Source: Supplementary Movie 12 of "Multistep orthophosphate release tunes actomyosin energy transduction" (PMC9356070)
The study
The authors ask how phosphate release from myosin II relates to its power-stroke, using modelling, single-molecule fluorescence and high-speed atomic force microscopy (hs-AFM) of purified rabbit skeletal muscle proteins.

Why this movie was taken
It is one of the raw hs-AFM recordings of heavy meromyosin (HMM, a two-headed myosin fragment) on actin filaments lying on a mica-supported lipid bilayer. There is no fluorescent marker; a scanning tip maps surface height, and brighter means higher. There are three panels, a, b and c, with clocks; a and b are black by the last frame, while c runs to 19.95 s. Frames are 0.15 s apart. The text available suggests HMM bound to one actin filament rather than bridging two, with ADP or ADP plus metavanadate (a phosphate analogue); the exact condition of each panel is not certain. The scale bar length is not given for this movie (30 nm in a related figure).

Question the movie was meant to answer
How are the head and lever arm of actin-bound myosin oriented relative to the filament, and does this change over time?

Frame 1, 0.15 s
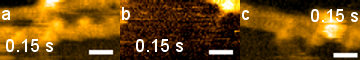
Muscle myosin II pulls on actin by swinging a lever arm. The motor domain of each head grips the filament, and the light-chain-bound lever amplifies small changes at the nucleotide site. HMM keeps two such heads, joined by a stretch of coiled-coil tail. In the normal cycle, ATP detaches the head and its hydrolysis primes the lever. The head then rebinds carrying ADP and phosphate, and phosphate release accompanies the power-stroke. With ADP alone, heads should hold actin strongly with the lever largely swung; metavanadate with ADP imitates retained phosphate and may favour earlier states. The experiment asks which lever orientations bound heads adopt, and whether they change.

At this moment HMM appears to be attached in panel c, where a tall mass sits on the actin filament's edge and lower projections reach from the same side onto the bilayer. The mass contains more than one high point, possibly two heads or a head and its lever, but domains cannot be assigned from one frame. In panel a, actin carries several raised knobs, probably bound heads, beside a taller mass. Panel b shows mostly low bilayer and one tall object, with no clear filament. Filament polarity is not evident, so lever direction cannot yet be called pre- or post-stroke.

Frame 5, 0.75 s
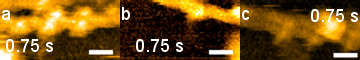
Actin in panel a appears to gain a bound HMM, or at least a newly lodged head. A raised bulge appears on the filament's lower edge between 0.60 and 0.75 s, where the edge had been smooth, and it lies opposite an existing knob. Together they resemble the slanted pair already beside them, so they could be two heads of one HMM or separate molecules. The tall mass leaves the view by 0.60 s. The other knobs then look taller mainly because the height scale resets, so this is not evidence of lever movement.

The tall object in panel b now proves to be part of an actin filament carrying a knob, probably HMM. Filament and knob come into view together, suggesting drift or filament displacement rather than stepping.

In panel c, HMM remains in place for 0.6 s with its projections similarly arranged. This fits strong binding, but shows no resolvable lever swing.

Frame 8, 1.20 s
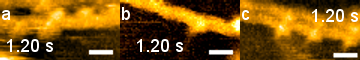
Actin-bound HMM persists at most sites while two attachments end. In panel a, the bulge that arrived by 0.75 s is still there at 1.05 s but gone by 1.20 s, leaving a smooth edge while its partner across the filament stays. It was therefore held for only about 0.3 to 0.6 s, perhaps one head of an HMM letting go while the other keeps hold, although tip force could also dislodge it, and absence from one scan cannot show departure. The neighbouring slanted pair keeps both its high points.

In panel c, the tall mass leaves between 0.90 and 1.05 s and actin continues unbroken beneath it, so it was probably loosely held material or an extra HMM. Three projections along one side keep their places, looking brighter because the height scale resets. They are spaced unevenly, about 1.3 and 1.7 scale bars apart, or 40 and 50 nm if the bar is 30 nm. The shorter gap is near the half-repeat of 36.8 ± 4.3 nm measured by hs-AFM on bare actin [PMC4337605]; the longer is not, so helical spacing alone does not set where heads sit.

In panel b, knob and filament shift together, so binding holds. No lever swing is resolved.

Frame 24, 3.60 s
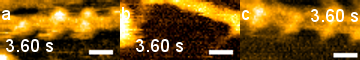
HMM in panel a regains the contact it had lost. The bulge missing at 1.20 s is back by 1.35 s opposite the same partner, and both stay through 3.60 s. It was thus absent from a single scan. Return to the same spot so quickly favours one head rebinding while its sister keeps the molecule tethered, though the tip may simply have pressed a head aside for that scan. The neighbouring slanted pair keeps both its high points throughout.

The paired high points in panels a and c keep an oblique lean in the same direction, as expected for heads on a polar filament. No lasting swing is resolved. The projections in panel c shift together by about one scale bar around 2.4 to 2.6 s and keep their spacing, and another enters view behind them, so the filament is drifting with its HMM rather than myosin stepping. Streaky material beside them for much of 1.20 to 3.15 s, gone by 3.60 s, may be a flexible tail or a loosely held head.

In panel b, the knob does not let go. From 3.15 to 3.60 s it travels with actin to the edge of view, still projecting from the same side, so the stretch left in view is bare because the filament moved.

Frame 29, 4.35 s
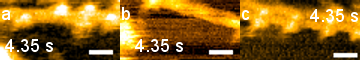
HMM in panel a appears to lose one contact while keeping another. The bulge opposite the middle knob, present since the start of the recording, shrinks by 3.90 s, is gone by 4.05 s and stays absent through 4.35 s, while its partner stays on actin. This is a different contact from the one that flickered at 1.20 s, which belongs to the neighbouring pair, so unsteady binding is not peculiar to one molecule. One head releasing while its sister tethers the HMM would explain it, though disturbance by the tip remains possible.

In that neighbouring pair, the lower head swells and grows taller at 4.05 s, in the same scan that the middle bulge vanishes, then becomes lower and streaky by 4.35 s. It is probably mobile or loosely held, or briefly joined by the head lost next door; this is too brief to call a lever swing. A knob also becomes clear at the edge of view by 4.20 s, either a newly bound HMM or one only partly visible before.

Panel c HMM keeps its spacing and lean, consistent with sustained binding. In panel b, the stretch in view is bare, but a bump remains on actin at the edge of view where the knob had travelled. Its brighter surroundings reflect height rescaling.

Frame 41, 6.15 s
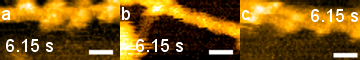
HMM in panel a mostly keeps its grip while actin moves beneath the tip. Between 4.95 and 5.40 s the knobs slide about 1.5 scale bars along the filament axis together, keeping their spacing and oblique lean. A surface object leaves the view too, so drift is likelier than stepping. The lower head that looked streaky at 4.35 s is compact again by 4.65 s, in its old orientation, as if a loosened head resettled without a lasting swing. The middle HMM's missing contact stays away through 4.95 s, is back at 5.10 to 5.40 s, and is gone again by 5.55 s beside the same tall partner. This on-off-on-off pattern at one molecule favours a head rebinding from a tether.

In panel c, one projection vanishes by 5.55 s as a tall mass sits on actin beside it. The mass lies farther along at 5.85 s and has gone by 6.00 s, when a lower projection is back at the old site, suggesting release and rebinding, or disturbance by passing material. At 6.15 s another tall mass covers the leftmost pair.

Panel b actin stays bare along its straight stretch, but a knob beside the tall bilayer object, with a faint thread running down to the bilayer, is now fully in view. It may be another bound HMM, the thread perhaps its tail.

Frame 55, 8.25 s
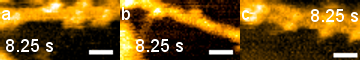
HMM mostly holds its binding sites on actin, with one apparent loss and one possible arrival. In panel a, the knob nearest the far end is tall through 6.75 s but drops in one scan by 6.90 s and, after a partial return at 7.05 s, stays near filament height through 7.95 s, so a head or whole HMM probably let go, although removal by the tip would look the same. The lower head of the neighbouring pair drops in the same scan. Its outline turns streaky around 7.20 to 7.50 s and clears again in its old place, but it stays low, as if loosely held. The middle HMM's weaker contact remains absent. By 8.25 s the surviving knobs have moved together along the axis with their spacing and lean kept, which means filament displacement rather than stepping.

Panel c's covering mass is gone by 6.30 s, exposing an obliquely leaning pair. The projection that had returned stays and becomes better defined, which supports rebinding.

In panel b, the knob beside the tall bilayer object persists. On the opposite edge of previously bare actin, a side bulge is absent at 7.95 s, present at 8.10 s and still there at 8.25 s, possibly arriving HMM. No lasting lever swing is resolved.

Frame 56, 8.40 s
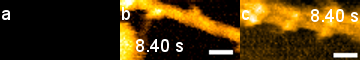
Actin in panel b keeps the side bulge that first appeared at 8.10 s. It is now narrower and more pointed, still on the same edge of a stretch that had been bare. Lasting into a third scan makes a newly bound HMM head somewhat more likely than a passing particle, but about 0.3 s is too short to show strong binding, and the change in outline is too small to read as a lever tilting. The knob beside the tall bilayer object also stays.

HMM in panel c holds its sites: the tall leftmost pair and the middle projections keep their spacing and oblique lean, while the projection at the far edge of view is less distinct, which one scan cannot distinguish from drift.

Panel a's recording has ended, so its blackness says nothing about detachment. Over its 8.25 s, most heads kept one lean while weaker contacts came and went, with no lasting lever swing resolved.

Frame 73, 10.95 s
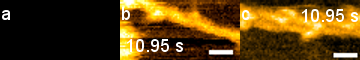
Actin-bound HMM shows both durable attachment and a change of site. In panel b, the side bulge that arrived at 8.10 s keeps its place on actin through 10.95 s, so it is probably a bound head. On the opposite edge, the knob beside the tall bilayer object is gone at 9.00 s, and in that same scan a similar knob stands about 1.4 scale bars along, opposite the side bulge. By 9.15 to 9.30 s it is at a third site, a similar distance farther, and stays there until 10.65 s. At 10.80 s the third and first sites are both partly recorded, and by 10.95 s the knob is back at the first. One weakly held HMM releasing and rebinding would explain this; tip pushing or several molecules remain possible. The side bulge barely moves along the axis, so lengthwise drift does not.

In panel c, one projection beyond the middle pair turns streaky at 8.70 s and is lost by 8.85 s, while the next one, already present, stays. From 9.90 to 10.35 s the remaining pairs drift together. The farther pair looks nearly upright during this fast drift, about 75° to the axis, and leans to roughly 55° by 10.95 s. Drift can shear an outline by some 8°, but the later part of the change came after the filament had nearly stopped, so it is a candidate tilt, close to the scatter between scans.

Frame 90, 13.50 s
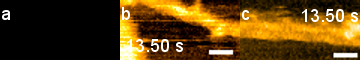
HMM-like material on panel b's actin again changes site while a neighbouring attachment stays put. The knob beside the tall bilayer object holds through 11.85 s. By 12.00 s that site is smooth and a similar knob sits farther along the same edge, opposite the persistent side bulge. It stays there through 12.75 s. By 12.90 s that site is nearly empty and tall, flat-topped material lies farther along, farther still at 13.05 s; a streaky knob is back opposite the side bulge at 13.20 s, and from 13.35 s a knob stands at the third site. The side bulge barely moves, so lengthwise filament drift is unlikely. These are the same three sites used between 8.85 and 10.95 s, evenly spaced at about 1.4 to 1.6 scale bars. Repeated use of fixed sites suits release and rebinding at equivalently facing actin subunits, though roughly 45 nm, if the bar is 30 nm, is longer than actin's half-repeat. Tip pushing or successive molecules remain possible, and muscle myosin II is not processive.

In panel c, the leaning pair is still held at 11.25 s but absent at 11.40 s. By 11.55 s a similarly leaning projection with a tall cluster stands about 1.8 scale bars farther along, a displaced or different HMM. That projection is gone by 12.30 s while the cluster stays, so the candidate tilt cannot be followed further.

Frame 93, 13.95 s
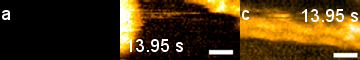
HMM-like material on panel b's actin appears to change site and return within 0.3 s. The knob on the filament's lower edge holds through 13.65 s. By 13.80 s that site is low and streaky, while a tall knob sits about 1.5 scale bars back along the same edge, and by 13.95 s a knob again stands near the first position. The streaks may be a head moving as the tip passes, so release and rebinding remains plausible. Two weakly held molecules, pushing by the tip or lengthwise filament movement could also explain it. Actin is moving too, carrying the persistent side bulge out of view, so that reference is lost. The step matches the spacing of the sites visited earlier, which supports fixed, repeating sites on the filament. At about 45 nm, if the bar is 30 nm, it exceeds the half-repeat of 36.8 ± 4.3 nm measured by hs-AFM on bare actin [PMC4337605], so either the bar is shorter or the sites are not simply half a repeat apart.

In panel c, the tall far-end cluster stays on actin. Blurred or streaky material recurs at one upper-edge site, probably a loosely held head. Neither panel resolves a lever swing.

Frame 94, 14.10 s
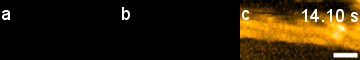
HMM-like material in panel c stays on actin but moves about 0.4 to 0.5 scale bars along it within one scan. The tall cluster that was near the edge of view at 13.95 s is now fully inside it and resolves into two close high points, set obliquely across the filament. They may be two heads, or a head and its lever. The weak streaks at the upper-edge site seem to shift the same way by a similar amount, and actin itself sits slightly lower, so drift of the filament with its cargo is likelier than myosin stepping. The streaky material is also fainter, as expected for a mobile head or tail, but one scan cannot show release.

Panel b's recording has ended, so its blackness does not mean detachment. It showed one attachment held for more than 5 s beside a knob that changed site repeatedly, without a resolved lever swing. Whether that knob was one HMM rebinding or several remains open.

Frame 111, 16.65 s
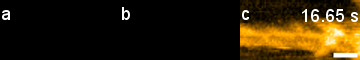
HMM in panel c keeps its hold on actin while looser material beside it clears and two lower contacts appear. The two high points remain near the far end through 16.65 s, moving sideways with the filament around 15.30 s and keeping their oblique lean. They look better separated at 16.20 s and merge into a broader mass by 16.65 s, too irregular a change to call a lever swing.

The blurred material on the upper edge persists through 15.15 s but is largely gone by 15.45 s, as if a mobile head or HMM let go, or the tip or drift swept it aside. By 15.90 s two projections stand on the lower edge, one beneath the cluster and one about 1.4 scale bars back. Both are present at 16.05 and 16.35 s, so these are probably two heads or two molecules held at once rather than one changing place. The one away from the cluster is weak at 16.20 s and gone by 16.50 s, while the one beneath the cluster stays.

A shallow lengthwise groove runs farther than one half-repeat if the bar is 30 nm, and this actin is about 1.5 times as wide as panel b's filament, so it is probably two filaments side by side. The cluster might then contact both.

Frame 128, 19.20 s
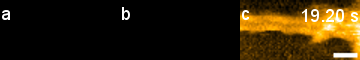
HMM-like material on panel c's actin changes site repeatedly, then settles. The projection beneath the tall cluster at 16.65 s is missing at 17.10 s, when a similar one stands about 1.3 scale bars back along the same edge, where the second contact had been at 15.90 to 16.35 s. It is beneath the cluster again by 17.40 s. At 17.70 s that site is only a streak and a low projection shows about 3 bars away, which is all that remains at 17.85 s; from 18.00 s the projection is back beneath the cluster and stays through 19.20 s. The cluster's visible high point barely moves along the axis, so lengthwise filament drift cannot explain this.

From 17.10 s only one clear projection stands at a time along this edge, favouring one weakly held HMM that releases and rebinds, and the split record at 17.70 s would suit a move partway through a scan. Two contacts coexisted at 15.90 to 16.35 s, however, so several molecules taking turns remain possible, as does tip pushing. The back-and-forth motion argues against directed stepping.

Once resettled, the projection keeps a similar oblique lean, mostly 55° to 70° to the filament axis, with no lever swing resolved.

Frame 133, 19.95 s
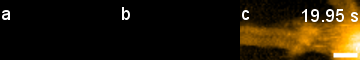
HMM in panel c holds its site while actin moves beneath the tip, unlike the earlier site changes. The lower projection and the tall cluster are steady until 19.35 s, then travel about one scale bar along the axis by 19.65 s and stop. A much taller mass near the far end comes further into view with them, keeping its distance from the projection. This common motion indicates lengthwise displacement of the filament and its cargo, not myosin stepping. Actin also continues sideways afterward. The filament and heads look dimmer because the tall mass resets the height scale, so this is not release.

Cluster and projection now form a nearly continuous oblique ridge across actin, possibly two heads of one HMM. Soft material beyond the upper edge from 19.65 s could be a mobile head or tail. The lean survives displacement, so no lever swing is resolved. Across all three recordings, attachments came and went, but I saw no confirmed lasting reorientation. Unknown filament polarity and nucleotide condition prevent calling the lean pre- or post-stroke.

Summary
Muscle myosin II converts small changes at its nucleotide site into lever-arm movement while the motor domain grips actin. HMM carries two such heads on a short tail, so one can release while the other tethers the molecule.

In panel a (0.15–8.25 s), most knobs, probably bound heads, stayed on actin with a steady oblique lean. Two different weaker contacts flickered. One appeared by 0.75 s and was missing only at 1.20 s. The other, in the neighbouring pair, was lost at 4.05 s, back at 5.10–5.40 s and lost again by 5.55 s beside a persistent partner. In panel b, a side bulge arrived at 8.10 s and was held for over 5 s, while a knob on the opposite edge moved back and forth among three evenly spaced sites from 9.00 s to the end. In panel c, most leaning pairs persisted for seconds until 11.25 s, apart from one projection lost at 8.85 s. Later a tall cluster stayed while a projection below it moved away and back (17.10–18.00 s). Shared shifts, as at 19.35–19.65 s, reflect filament displacement rather than stepping.

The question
The movie answers partly. Bound HMM projects obliquely from actin, and neighbouring molecules lean the same way (panel a at 3.60 and 4.35 s; panel c at 4.35 and 8.40 s), though not equally: in panel c one outline stays near 64° to the filament axis and its neighbour near 78°, each varying by about 8° between scans. That lean usually survives for seconds and returns after loosening or displacement. I saw no confirmed lasting reorientation. The best candidate, in panel c, went from about 75° at 10.05 s to 55° at 10.95–11.10 s. Fast drift until 10.35 s explains only part of it, but the outline was back near 66° at 11.25 s and was lost by 11.40 s. Head and lever cannot be separated reliably, and swings faster than the 0.15 s scan would be missed. Unknown filament polarity and nucleotide condition prevent calling the lean pre- or post-stroke.

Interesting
First, in panel a single contacts came and went beside stable partners, at two neighbouring sites. The two heads may hold actin unequally; in cardiac HMM bound to thin filaments without nucleotide, the two heads do have different lever conformations, a sign of uneven strain [PMC13510625]. Confidence is moderate. Compare single-headed S1 with HMM, and vary tip force and ADP or vanadate concentration.

Second, single projections changed site back and forth in panels b and c while nearby material stayed put. In panel b the three sites were reused and lay 1.4 to 1.6 scale bars apart. Weakly held HMM may release and rebind at repeating sites on actin. Confidence is low to moderate, because tip pushing or successive molecules would look similar, two contacts coexisted in panel c at 15.90–16.35 s, and about 45 nm, if the bar is 30 nm, is longer than actin's half-repeat. Test with a calibrated scale, lower force, reversed scan direction and very sparse HMM.

Third, panel c's actin is about 1.5 times as wide as panel b's and carries a lengthwise groove, suggesting two filaments side by side, with the cluster perhaps touching both. Bridging could strain the heads and fix their lean. Confidence is moderate for the paired filaments, low for bridging. Test with height profiles, polarity-marked actin and comparison with isolated single filaments.

